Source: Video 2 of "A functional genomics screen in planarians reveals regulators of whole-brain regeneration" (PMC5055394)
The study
The authors listed genes whose transcripts change while the planarian Schmidtea mediterranea regrows its head, knocked many of them down by feeding worms double-stranded RNA (RNAi), cut the worms, and examined the regenerating nervous system and the animals' behaviour.

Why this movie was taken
It records live animals after RNAi of soxB2-2, which encodes a SOX family transcription factor; Video 1 is the matching film of control(RNAi) animals. In the general protocol, worms are fed dsRNA three times over 10-11 days, amputated in front of the pharynx 5 days later, and left to regenerate for 6 days (10 days for behavioural assays); the exact day of this film is not stated. Whole unstained worms in a dish, with no fluorescent marker; live imaging in the study used a stereomicroscope. Single view, with no labels, clock or scale bar. Animals in the study were generally 2-5 mm long. The frame interval is not given, and many frames are duplicates.

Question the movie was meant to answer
How do soxB2-2(RNAi) animals behave, and how, if at all, do they respond to vibrations in their environment?

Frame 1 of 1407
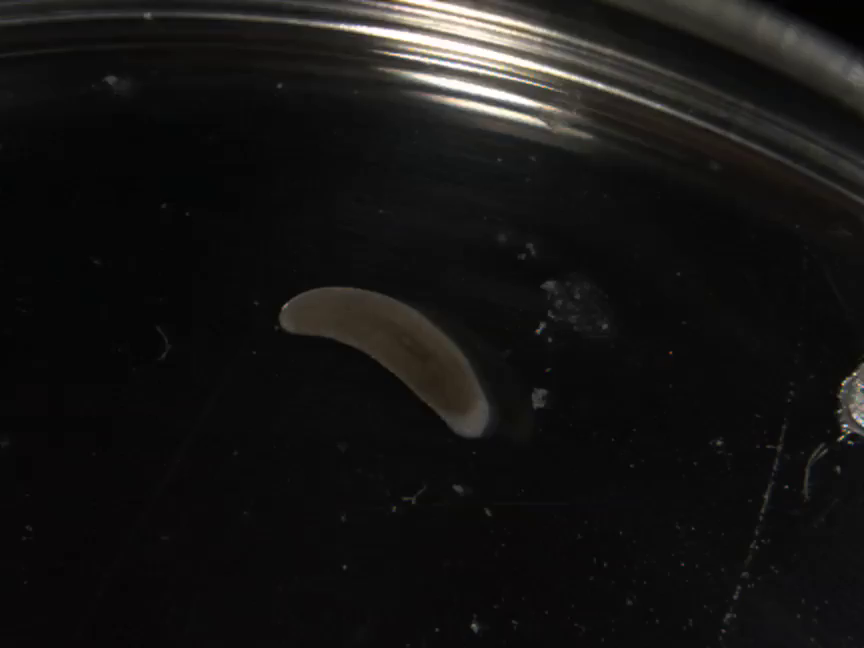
The animal is a regenerating planarian, seen by its own pigment and tissue opacity. In planarians generally, beating cilia on the ventral epithelium drive smooth gliding over secreted mucus, while circular, longitudinal and diagonal body-wall muscles bend, shorten and lengthen the body. A bilobed brain and paired ventral nerve cords steer these effectors using input from light, chemical and mechanical sensors. After amputation, stem cells (neoblasts) supply progenitors that rebuild the missing head, including its neurons. SoxB-family factors help specify neural cells in many animals, so losing soxB2-2 could alter which sensory or central neurons are made or how they work. The film tests whether such worms move normally and how they react to vibration, which reaches muscle through mechanosensory neurons and their circuits.

The worm has survived knockdown and grown new tissue: a pale, unpigmented cap at one end contrasts with the brown older body, probably the regenerated head. Eyespots are not resolved, so that polarity is provisional. The body is extended, with smooth edges and a gentle curve, so the muscles are not in a strong whole-body contraction; the bend may reflect greater muscle shortening along the inner flank. One frame cannot show whether it is gliding or resting, or whether its sensory responses are abnormal.

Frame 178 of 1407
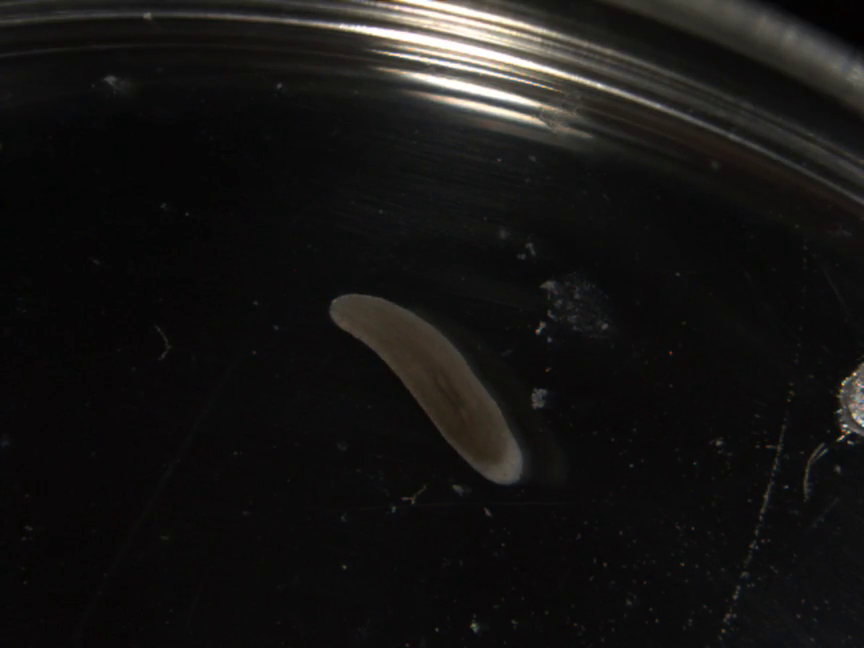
The worm is crawling with its pale end in front, which supports reading that cap as the regenerated head. Both ends advance together by roughly a fifth of a body length, and the tail follows around the curve the body had already taken. The body straightens and lengthens slowly, by about 5%, at nearly constant width, with no travelling constrictions or inchworm-like cycles. That fits cilia-driven gliding, with body-wall muscle relaxing slightly and adjusting the bend, though the cilia themselves are not resolved. Ventral cilia and the control of forward travel therefore seem to work after soxB2-2 knockdown. Without a time scale, speed cannot be judged against normal.

A darker elongated structure along the midline, fairly near the head, is probably the pharynx region; its forward position suits a fragment cut just in front of the pharynx. The worm shows no abrupt shortening, so neither a spontaneous contraction nor a vibration response has appeared yet.

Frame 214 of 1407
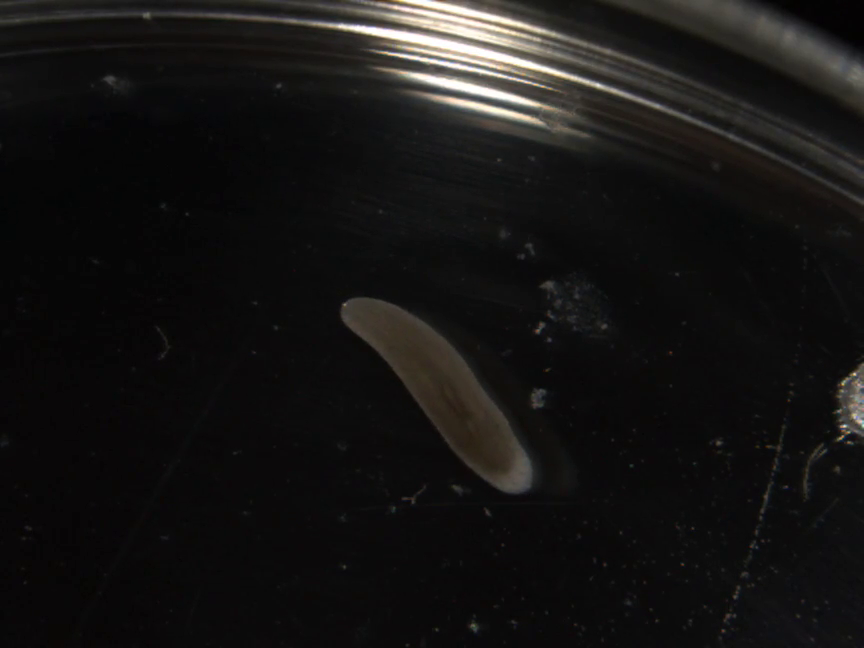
The worm keeps gliding head-first at a steady pace. The pale cap and the tail tip both move forward by about one-twentieth of a body length, in small, even steps with no pause or lunge. Length and width barely change, and the gentle bends along the flanks persist. The propulsive force is therefore probably spread along the ventral surface, as expected from many beating cilia, while body-wall muscle holds posture at low, fairly constant tone. Peristaltic crawling should instead have produced alternating shortening and lengthening, and none appears.

The advance per frame is similar to, or slightly greater than, that of the previous interval, so forward drive is sustained after soxB2-2 knockdown. The worm shows no startle-like shortening. Without a visible sign of when vibration is applied, this calm could mean that no stimulus has arrived or that one went unanswered, so it says nothing yet about mechanosensory function.

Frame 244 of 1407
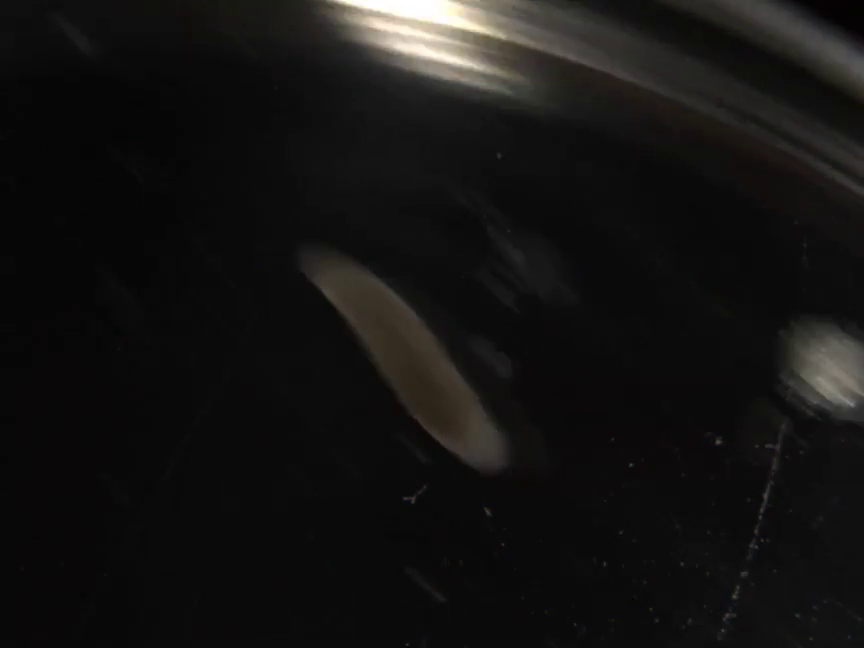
The worm has probably just received its first visible mechanical stimulus, and its body-wall muscle has not visibly contracted so far. The worm and the debris around it shift together, first slightly and then abruptly, while a scratch and many specks nearby stay put, so the dish itself has probably been pushed or jolted. The worm is carried tail-first, opposite to its earlier head-first gliding, which also points to passive transport. Before blur sets in, it still gains about 3% of a body length on the nearest debris in the direction of its head, so ventral cilia probably keep driving it while the dish starts to move.

In other work, S. mediterranea shortens its body in response to vibration (PMC12626421): mechanosensory neurons probably drive circuits that contract longitudinal muscle. Here the body keeps its extended shape and gentle bend, and its slight extra length at the end fits motion blur along the axis. That could reflect weak sensing or failed transmission after soxB2-2 knockdown, but the jolt is still under way, so a delayed response remains possible. The frames once it settles will be more telling.

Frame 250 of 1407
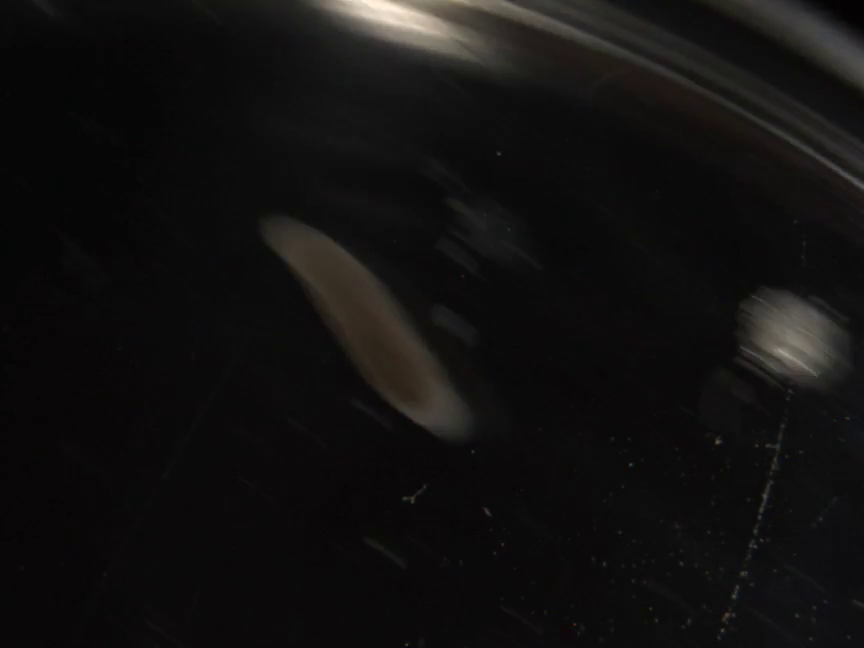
The worm is still being carried by the jolted dish, and its body-wall muscle shows no whole-body shortening. The body moves tail-first by about one-sixth of its length, nearly all in one quick step, and nearby loose debris shifts by almost the same distance in the same direction. The worm keeps its place among that debris, so cilia or muscle contribute little detectable movement of their own. It does not reverse actively, and any continued gliding is too slight to separate from transport.

Body length and the gentle bend persist, which suggests that longitudinal muscle has not been strongly recruited. The pale head end looks slightly blunter, but motion blur makes a small local contraction there uncertain. If vibration normally triggers rapid shortening, its absence this far into the jolt modestly strengthens the case for weakened sensing or transmission after soxB2-2 knockdown. Low stimulus strength or a response delay remains possible, especially as the frame interval is unknown.

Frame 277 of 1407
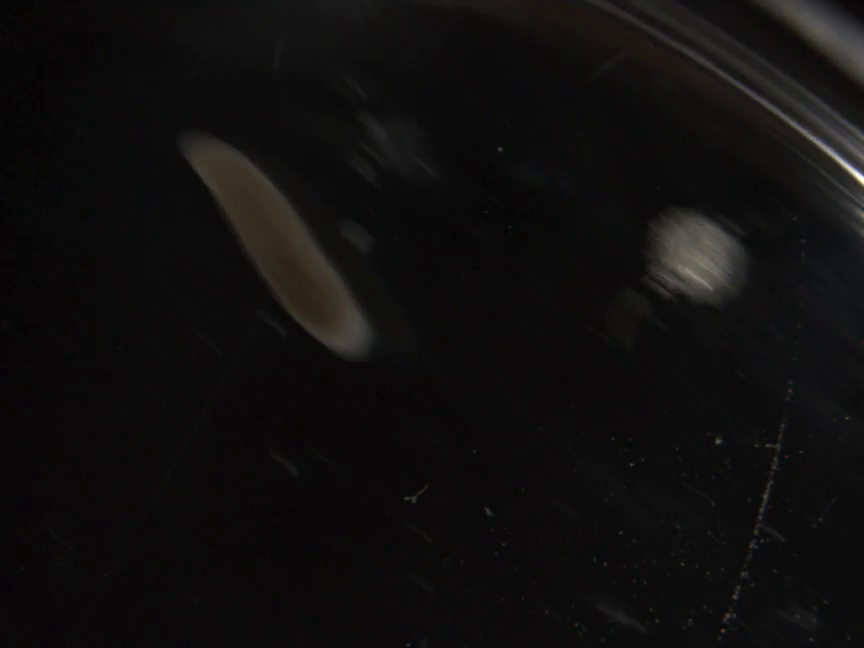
The worm is still riding the moving dish, and its longitudinal muscle has not produced a clear startle contraction. The body travels tail-first by a little over two-fifths of its length in several successive steps, and nearby loose debris moves almost as far in the same direction. The worm gains perhaps 4% of a body length on that debris toward its head, which is about what its earlier ciliary gliding would give, though blur makes so small a gain uncertain.

The body ends only about 3-4% shorter, with a slightly altered angle. The shortening comes gradually as motion blur eases, so it could be sharper imaging, slight passive turning or a small change in muscle tone. It lacks the abrupt shortening and widening expected of strong longitudinal contraction. The pale head stays rounded and extended, so the bluntness noted earlier has not developed into retraction.

The lack of response has now outlasted several displacements, which fits weakened mechanosensory signalling after soxB2-2 knockdown a little better. However, smooth carriage may be a poor vibration stimulus, and a late response is still possible.

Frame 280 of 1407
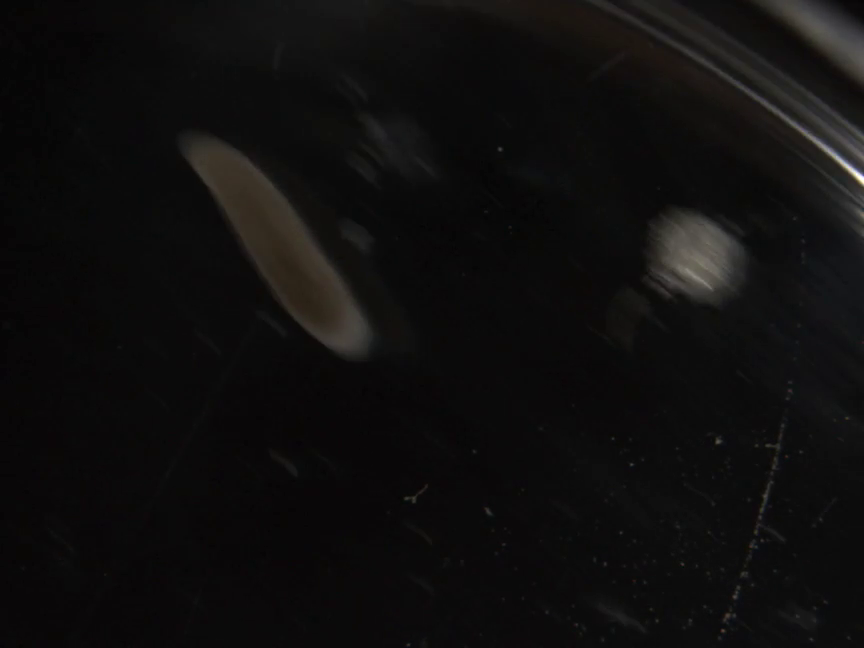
The worm shows no new movement or muscle response: its outline, bend, length and pale rounded head all match the previous frame. The nearby loose debris also keeps its place and the same motion-blur streaks, so this is probably a duplicated exposure rather than a worm holding still after the jolt.

The interval therefore adds nothing for or against a mechanosensory defect after soxB2-2 knockdown, and it cannot show whether ciliary gliding has stopped or continues. It also means that less real time may have passed since the jolt than the frame count suggests, so a delayed contraction of longitudinal muscle is still possible.

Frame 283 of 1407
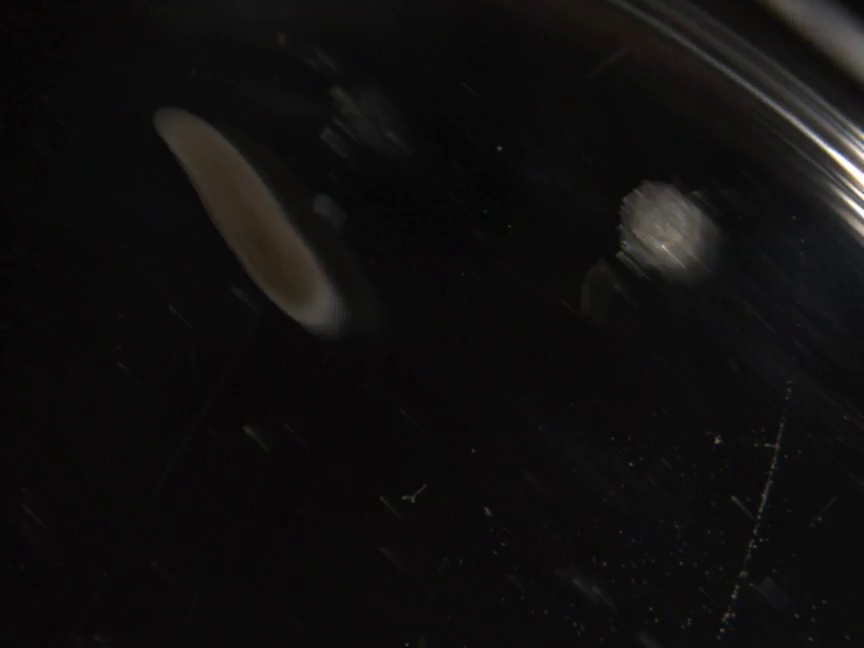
The worm is still being carried by the moving dish, and its longitudinal muscle again produces no detectable startle contraction. It moves tail-first by about one-eighth of its length, and the loose debris shifts by almost the same amount in the same direction. Ciliary gliding or muscle activity therefore explains little of this travel. The step also supports reading the previous still pair as a duplicated exposure in an ongoing jolt, not as the jolt ending.

Body length, width and the shallow bend are all essentially preserved, and the pale head stays extended. The tail tip looks rounder, but blur there has eased, so this need not be a local contraction. A widespread circuit-driven contraction should shorten and broaden the worm, and neither appears. Weakened mechanosensory signalling after soxB2-2 knockdown remains plausible, as do a weak stimulus and a delayed response.

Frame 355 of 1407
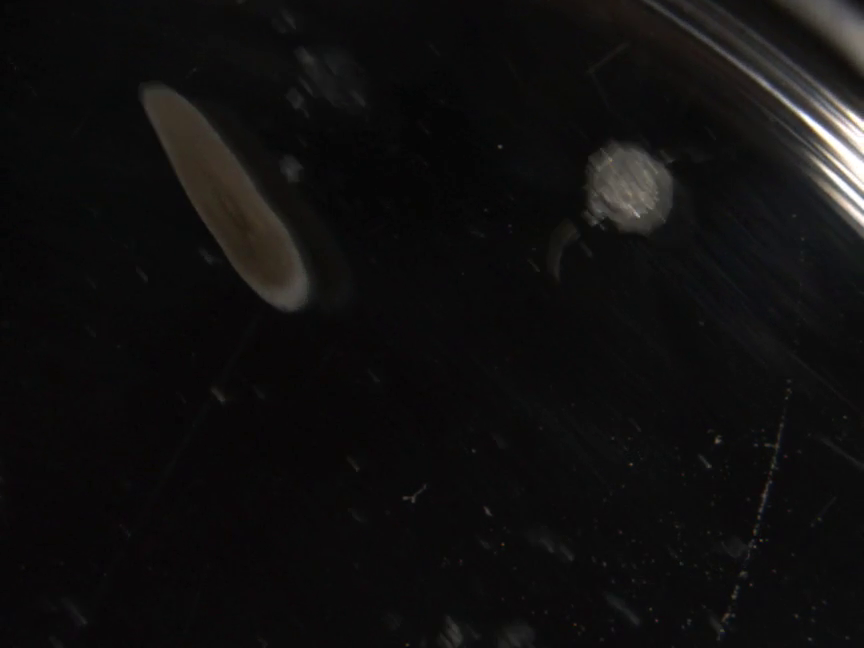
The worm keeps gliding on its ventral cilia while the dish is still being jolted, and its body-wall muscle gives no startle contraction. The dish moves in separate pushes with brief rests, carrying worm and loose debris backward relative to the worm, but the worm now clearly lags behind. Its head advances past two nearby debris pieces by about one-twelfth of a body length, gradually and through the rests too. Per frame that is about its pace before the jolt, so cilia were probably neither arrested nor sped up by the stimulus.

In the sharp views during the rests, body length and width lie within about 1% of their values just before the jolt. The apparent shortening since the previous frame is mostly loss of motion blur. A slight change in body angle could be mild muscular steering.

Earlier notes suggested smooth carriage as a weak stimulus; these repeated pushes make that less likely. Forward drive thus appears intact without an escape contraction, consistent with impaired vibration sensing or transmission after soxB2-2 knockdown. In the matching control film, worms given comparable dish pushes shorten by roughly a fifth and broaden little, so this lack of shortening does look abnormal.

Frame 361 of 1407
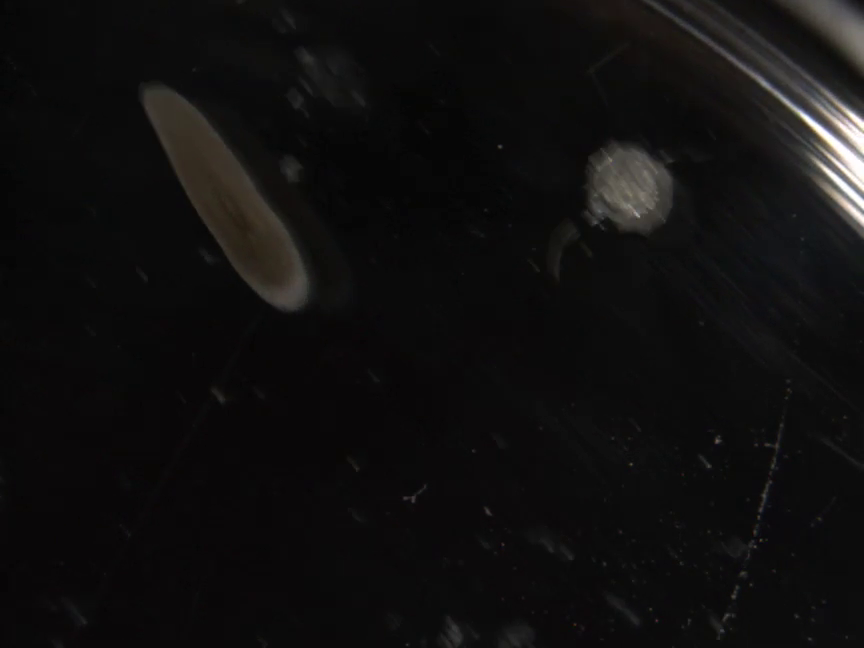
The worm shows no new gliding or muscle response over this interval. Its length, bend, pale rounded head and position beside the nearest loose debris are all unchanged, and the debris keeps the same streaks. The matching streaks mean this is most likely one exposure repeated, rather than a worm that has frozen. During the earlier real rests, by contrast, its head kept creeping forward past the debris.

The interval therefore does not show that ciliary drive has stopped, and it adds no further evidence that longitudinal muscle fails to contract after the pushes. The case for weakened vibration sensing or transmission after soxB2-2 knockdown stays where the previous note left it, and a delayed contraction remains possible.

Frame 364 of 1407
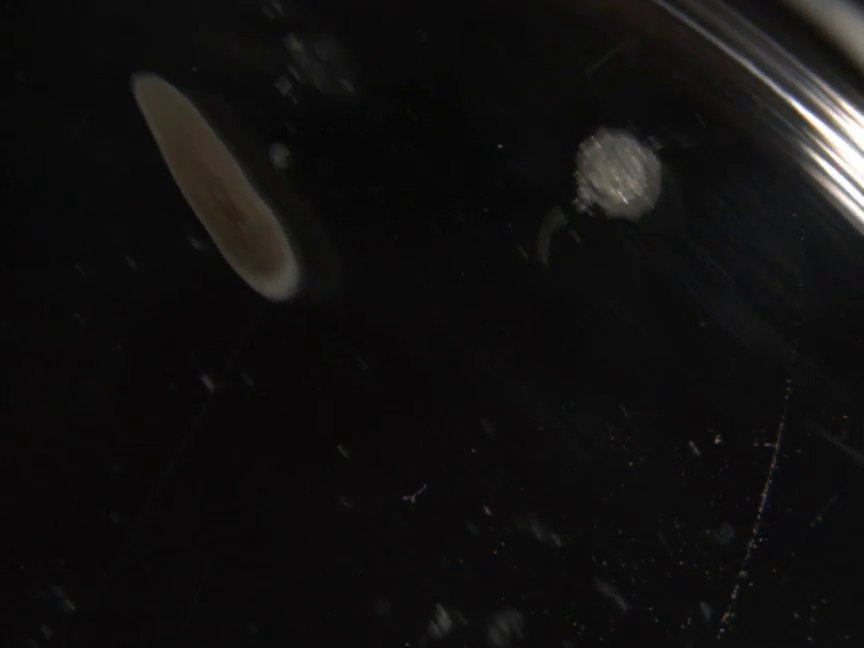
The worm is being carried tail-first by another push of the dish, and its longitudinal muscle again shows no startle contraction. Its body shifts by about one-twentieth of its length, and the loose debris beside it moves the same way by almost the same distance, so most of this travel is passive. The head may gain about one-hundredth of a body length on that debris, in the direction expected from continued ciliary gliding, but this is close to what blur could produce.

Length, width, the gentle bend and the extended pale head are all preserved, with none of the broadening that strong longitudinal contraction would cause. The renewed motion supports reading the previous still interval as a repeated exposure rather than a freeze. The worm has thus met one more push without visibly contracting, which remains compatible with impaired vibration sensing or transmission after soxB2-2 knockdown, though one small step adds little and a weak stimulus is still possible.

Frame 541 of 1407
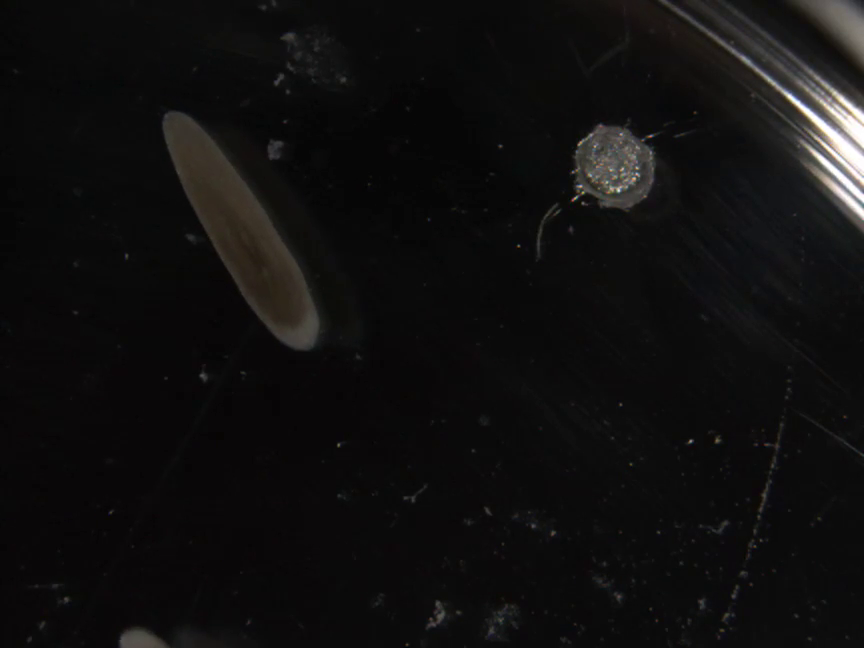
The worm glides on unobstructed now that the dish is still, and it never made a delayed contraction. Nearby loose debris stays essentially in place once the last small push ends, while the worm advances head-first by about one-fifth of its length. Head and tail move together in even steps, with no travelling constriction. The advance per frame is close to that before the jolts, so ventral ciliary drive probably continues at its ordinary level rather than being arrested or boosted into escape.

The body straightens slightly and lengthens by about 4%, which fits mild postural relaxation or steering and is the opposite of a vibration response. The delayed response that earlier notes left open is now unlikely, although a very brief twitch could be missed. In the control film, worms stay visibly shortened for at least a hundred frames after the dish comes to rest, so a response of that kind could not have been missed here. This strengthens the case for impaired vibration sensing or its coupling to longitudinal muscle after soxB2-2 knockdown, with locomotion spared.

A second pale, rounded end enters the field against the still debris, probably another worm gliding under its own power.

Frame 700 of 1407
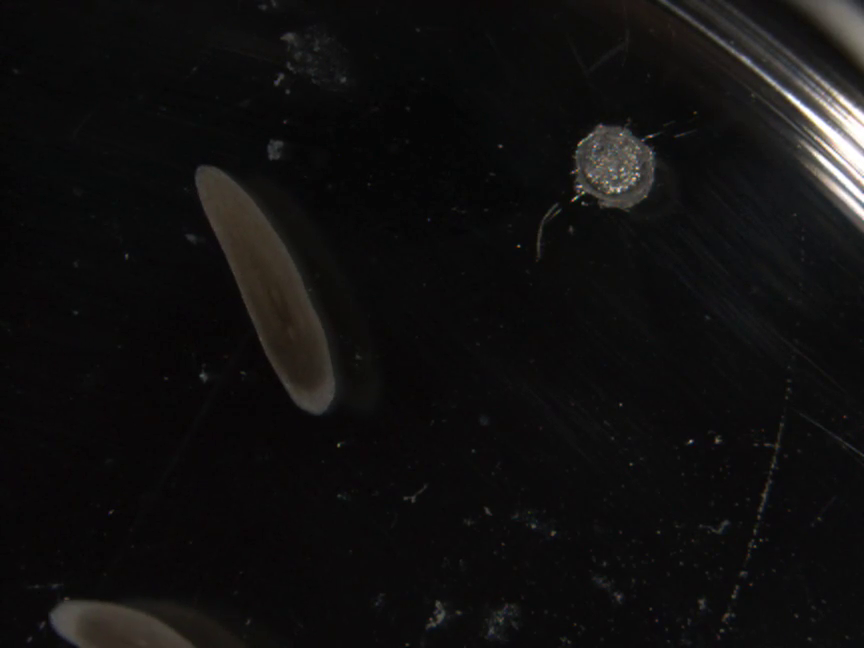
Both worms are gliding undisturbed, and the second supports the reading that locomotion survives soxB2-2 knockdown. It is clearly a planarian now: a pale cap leads and a brown body follows. Its cap travels about as far as the first worm's head, which gains roughly a quarter of a body length. Similar steady advance in two animals makes functional ventral cilia and sustained forward drive less likely to be a quirk of one individual. It also strengthens the identification of the pale end as the regenerated head.

The first worm's head veers slightly and the body follows, turning by only a few degrees while its length stays constant. This is probably steering by slightly unequal longitudinal-muscle tone on the two sides, so muscle can still make graded adjustments even though no whole-body contraction was seen.

The dish and debris stay still, so this calm offers no new test of vibration sensing, and how the second worm responds to vibration remains unknown.

